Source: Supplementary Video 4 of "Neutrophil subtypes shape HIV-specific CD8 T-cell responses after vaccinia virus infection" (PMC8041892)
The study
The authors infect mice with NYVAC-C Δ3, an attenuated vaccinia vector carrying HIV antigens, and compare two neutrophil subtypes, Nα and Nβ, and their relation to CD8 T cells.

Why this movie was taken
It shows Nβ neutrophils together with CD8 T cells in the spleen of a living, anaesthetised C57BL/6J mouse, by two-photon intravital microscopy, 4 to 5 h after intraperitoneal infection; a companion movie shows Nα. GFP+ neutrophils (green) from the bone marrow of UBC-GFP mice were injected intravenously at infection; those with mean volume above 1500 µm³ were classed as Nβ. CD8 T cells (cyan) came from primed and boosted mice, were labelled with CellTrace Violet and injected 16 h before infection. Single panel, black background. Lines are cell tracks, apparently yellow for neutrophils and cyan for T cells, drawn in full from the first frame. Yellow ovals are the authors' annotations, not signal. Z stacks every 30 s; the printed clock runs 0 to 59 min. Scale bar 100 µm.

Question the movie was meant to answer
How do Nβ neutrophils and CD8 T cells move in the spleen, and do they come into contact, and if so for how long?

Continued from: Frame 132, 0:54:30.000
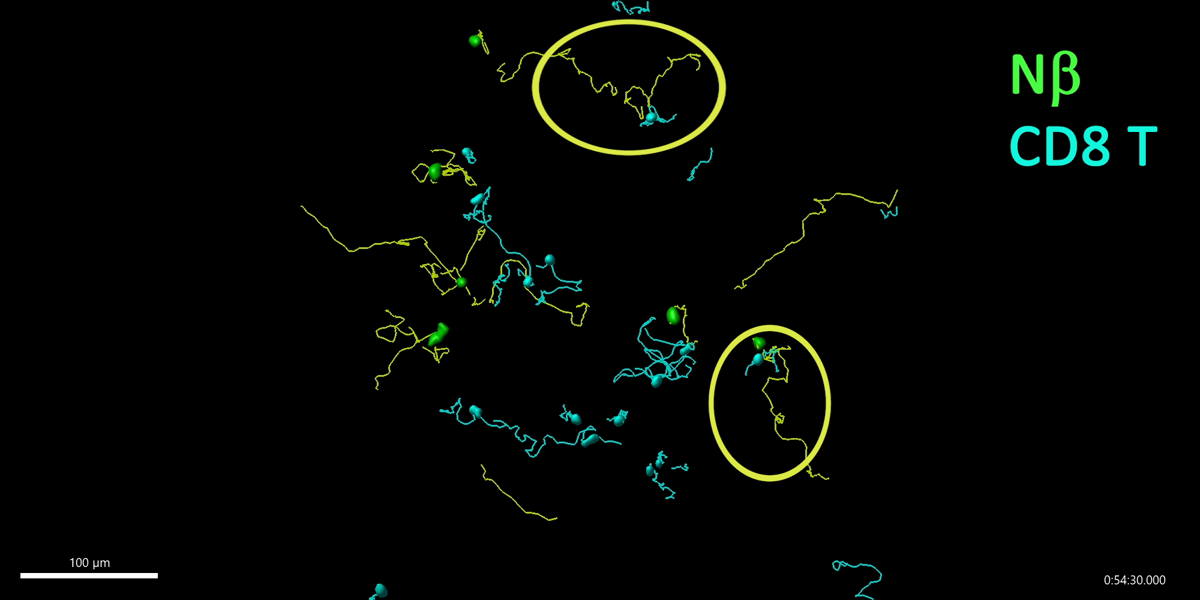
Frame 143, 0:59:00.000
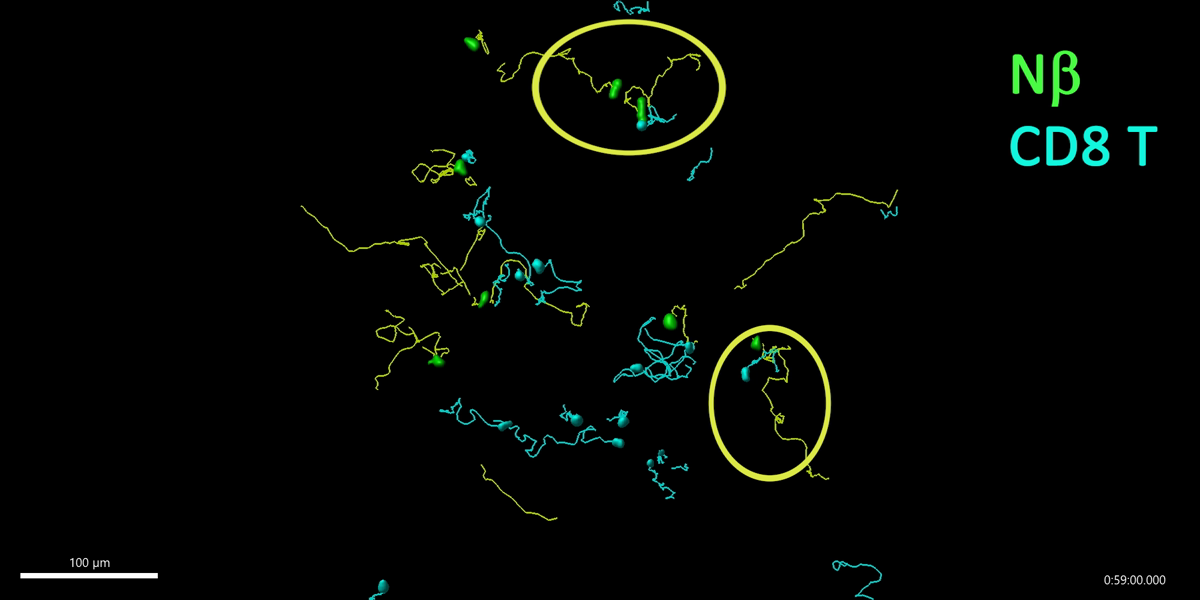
The upper circled encounter resumes while the lower one comes apart. Both upper Nβ cells are back by 55:00, confirming a detection gap. One crawls to its T cell, touches or overlaps it by 56:30–57:00, and is still there, stretched, at 59:00. The T cell shifts about 8 µm toward the neutrophil as they meet, so both partners contribute. This second meeting, closer than the first, suggests a shared niche or residual attraction, though neither is shown.

In the lower group, the T cell creeps off from about 55:30, then elongates and speeds up after 57:30, ending about 14 µm from where it started while the Nβ cell stays almost put. Their centres are now about 24 µm apart. This ends some 19 min of keeping company, in which apparent contact was intermittent. The T cell breaking away fits weak, reversible adhesion rather than a firm conjugate.

Another Nβ cell moves about 19 µm to reach a stationary T cell by 59:00. Two T cells migrate 20–25 µm without a visible Nβ partner, though smaller neutrophils are not drawn. Over the hour, Nβ–T-cell encounters recur, with apparent touching lasting up to several minutes and looser association up to about 19 min; their functional effect remains untested here.

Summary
Nβ neutrophils and CD8 T cells crawl through the same region of spleen, so their paths repeatedly cross. The neutrophils stretch, round up and alternate pauses with runs, as actin-driven amoeboid crawling would produce; most average 2–6 µm/min in projection, near the 5.8 µm/min reported for neutrophils crawling in lymph nodes (PMC6754587). Many T cells keep to small territories, though some migrate 20–40 µm, especially after 32 min.

One Nβ cell stayed beside a T-cell pair until about 8:30, then crawled away while the pair remained. A central Nβ cell visited two T cells in turn, touching or overlapping the first from about 22:00 to 26:00 and the second from 34:30 to about 38:00. In the upper circled group, a neutrophil came within a few µm of its T cell from about 31:00 to 36:00, withdrew, and an Nβ cell touched or overlapped that T cell from about 57:00 to the end. In the lower group, a neutrophil kept near its T cell from about 38:00, touched it on and off between 47:30 and 51:30, and parted as the T cell crawled off after 57:30. Meetings were therefore recurrent and reversible, probably shaped by local cues and weak adhesion.

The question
Partly answered. Nβ cells move in a stop-and-go manner and often make the approach, while CD8 T cells range from confined to migratory. Apparent touching lasts about one to four minutes at a time. Looser association reached about 8 min at the T-cell pair and about 19 min in the lower group, where gaps opened to more than 10 µm, so lasting contact is not shown. The frames at 24:30 (central encounter), around 51:00 (lower contact) and at 59:00 (upper contact, lower pair separated) show this best. Depth overlap, detection gaps and few cells limit certainty. The companion Nα movie follows the same T cells in the same field, so some T cells that look unaccompanied here pass close to Nα neutrophils. Without chance-encounter controls, antigen labels or functional readouts, the movie cannot show attraction, antigen presentation or T-cell activation, nor how Nβ differs from Nα.

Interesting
1. Two Nβ cells converged on one T cell's territory in the upper group and lingered side by side (47:00, 59:00). Neutrophils may recruit each other, or share a chemokine-rich niche. Confidence is low, from one clear case. Test by comparing with randomised tracks, blocking LTB4 or CXCR2 signalling, and labelling stroma and dendritic cells.

2. CD8 T cells stay in local territories even after a neutrophil leaves, and a small cluster mills in place. Stroma or dendritic cells, rather than Nβ cells, may retain them. Confidence in confinement is moderate; in its cause, low. Test by labelling those cells, depleting neutrophils and comparing uninfected mice.

3. Some Nβ objects may be more than one cell. At 31:00 one swelled by half exactly while an adjoining Nα object was missing from the companion movie; at 52:00 it doubled by gaining a lobe. Side-by-side Nβ cells also vanish and return together. A cell of 1500 µm³ would be about 14 µm across if spherical, large for a mouse neutrophil, so the size class could partly reflect touching pairs or blur. Confidence is moderate that joining occurs, low for how often. Test with nuclear labels, mixed-colour neutrophils and volume calibration beads.

